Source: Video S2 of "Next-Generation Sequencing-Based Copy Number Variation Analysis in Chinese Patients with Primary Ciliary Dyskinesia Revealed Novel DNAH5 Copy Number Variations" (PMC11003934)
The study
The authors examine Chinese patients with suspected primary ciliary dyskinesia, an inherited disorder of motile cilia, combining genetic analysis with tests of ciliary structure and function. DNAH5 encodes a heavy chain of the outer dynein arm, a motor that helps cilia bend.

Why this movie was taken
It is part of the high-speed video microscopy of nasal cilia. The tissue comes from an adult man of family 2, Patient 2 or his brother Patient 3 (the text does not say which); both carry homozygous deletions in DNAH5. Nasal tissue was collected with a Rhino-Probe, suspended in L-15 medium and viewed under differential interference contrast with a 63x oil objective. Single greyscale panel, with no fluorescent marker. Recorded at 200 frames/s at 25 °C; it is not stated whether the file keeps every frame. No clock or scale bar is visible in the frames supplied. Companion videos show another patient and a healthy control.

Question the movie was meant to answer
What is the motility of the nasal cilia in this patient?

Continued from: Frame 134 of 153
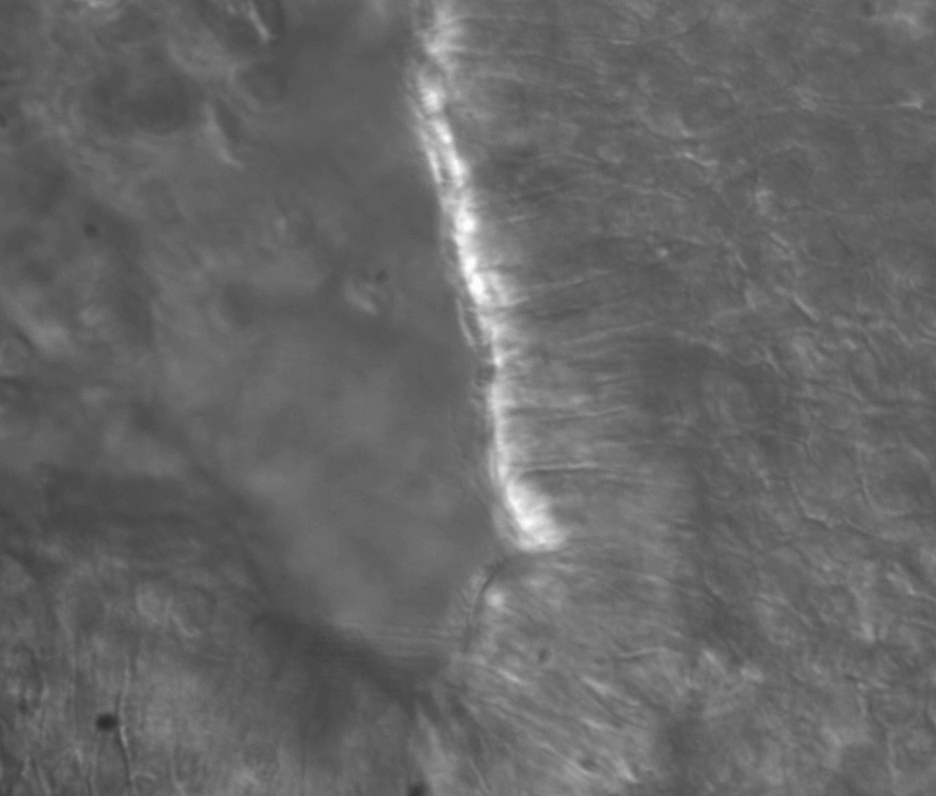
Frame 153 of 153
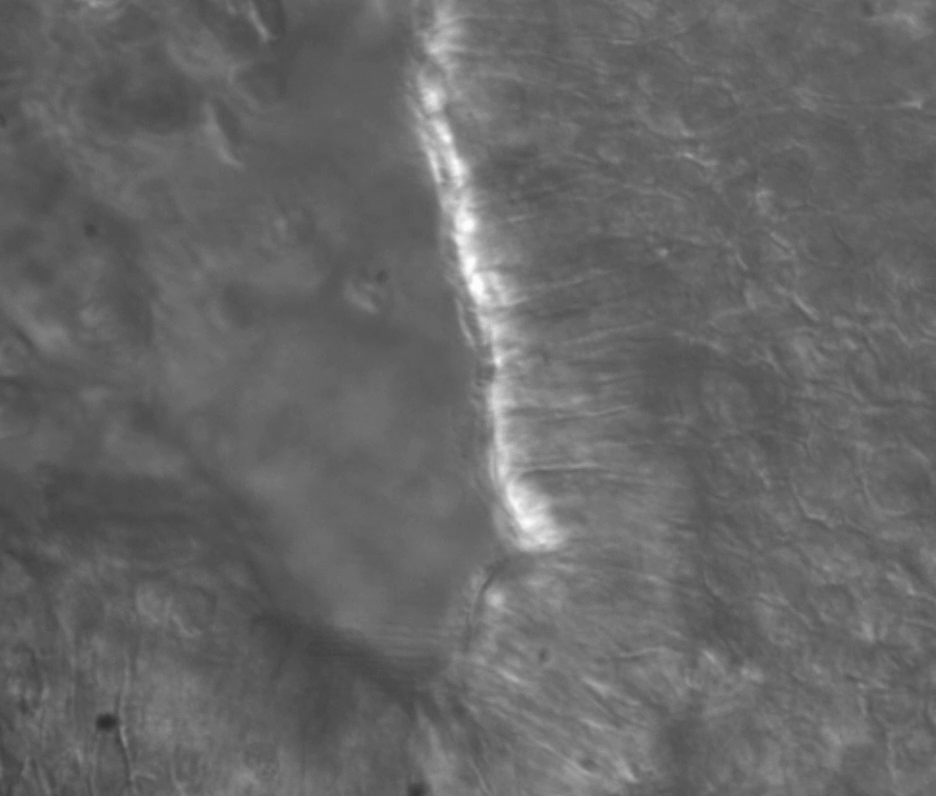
The border cilia finish the clip without a visible stroke, a stillness of about 760 ms if every frame was kept, or one full cycle at about 1.3 beats per second. The thin strand on the fluid side keeps its curve and gap, and the striations behind the border hold their positions.

The deeper rounded profile has nearly regained the look it had at the start, as the drifting patch fades and moves off beyond it. From first frame to last the patch travelled about three and a half cilium lengths, roughly 20 micrometres if the cilia are of usual length, mostly parallel to the border. It was a passing body and gives no support for residual ciliary motility.

The clip's answer is static cilia, or at most a twitch too small to resolve. Loss of DNAH5 probably leaves the axonemes without outer arms, and the inner arms that remain cannot start a visible bend, so these cilia could not clear mucus. Sampling damage could look the same; more sites, and outer-arm staining or electron microscopy, would help separate them.

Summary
Nasal ciliated cells move mucus by beating: dynein motors slide neighbouring microtubule doublets, and anchoring turns sliding into bending. Outer dynein arms, which need DNAH5, normally supply most of the power. In this patient's epithelium, the cilia attributed to the bright apical-looking border make no visible power or recovery stroke from frame 1 to frame 153, about 0.76 s if every frame was kept. Healthy nasal cilia at room temperature, at about 12 beats per second (PMC8305583), would complete about seven to twelve beats in that time. The border, the striations behind it (most likely the sides of columnar cells) and the strand on its fluid side hold their positions, and no wave passes between cells. In the companion healthy clip, by contrast, a fringe on the fluid side beats about once every 4-5 frames.

The one moving thing is a blurred, roughly cell-sized patch deep in the tissue. It slides mostly parallel to the border for about three and a half cilium lengths, brightens as it crosses a rounded cell profile (frames 76-100), then moves off, leaving that profile much as it was at frame 1. It is probably a loose cell or fragment drifting out of focus. Probably the axonemes lack outer arms, and the remaining inner arms cannot start a visible bend; in other DNAH5 patients some inner arms are lost too (PMC12310455).

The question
The cilia in this field appear static, or move too little to resolve. The movie answers the question partly: clearly for the absence of full strokes along this border, less so for the patient as a whole. Frames 1, 53, 86, 116 and 153 show the same border, and the consecutive frames 70-76 show no intermediate pose. The border has no rhythm of its own, since its faint flicker is largely a tremor shared with distant tissue; a shared rhythmic movement of about a hundredth of a cilium's length should have shown. Three limits remain. Individual cilia are not resolved within the border, so an uncoordinated twitch could be missed; a single strip may not represent the whole nasal lining; and the true time between frames is uncertain. Stillness fits DNAH5 loss, as in another patient with wholly immotile cilia (PMC13256310), but does not prove it, since damage during sampling could look the same.

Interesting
1. The deep patch moves one way, quickly up to about frame 70 and more slowly after. Its travel, roughly 20 micrometres if cilia are of usual length, is far more than Brownian motion would give a body that size. Chamber drift is the simplest cause, but cilia beating outside the field could also push it. Confidence in drift is moderate. A focal series, a wider field and added tracer beads would test this. The small dark specks cannot help, because the same specks recur in the healthy clip and so belong to the optics.

2. The healthy clip's beat of 4-5 frames would mean about 44 per second at 200 frames/s, far above normal at 25 °C. That file probably skips frames, and this one may too, in which case the cilia stayed still for longer than 0.76 s. If both were sampled alike, about 33 healthy beats would fit here. The original recordings would settle it.

3. The healthy epithelium carries a clear fringe outside its bright apical line. Here only thin strands lie there, and the bright border stops abruptly at its lower end while the tissue edge continues. Cilia may be flattened, matted or missing, or the surface may tilt out of focus; I cannot choose. Acetylated tubulin staining with a focal series would show which.

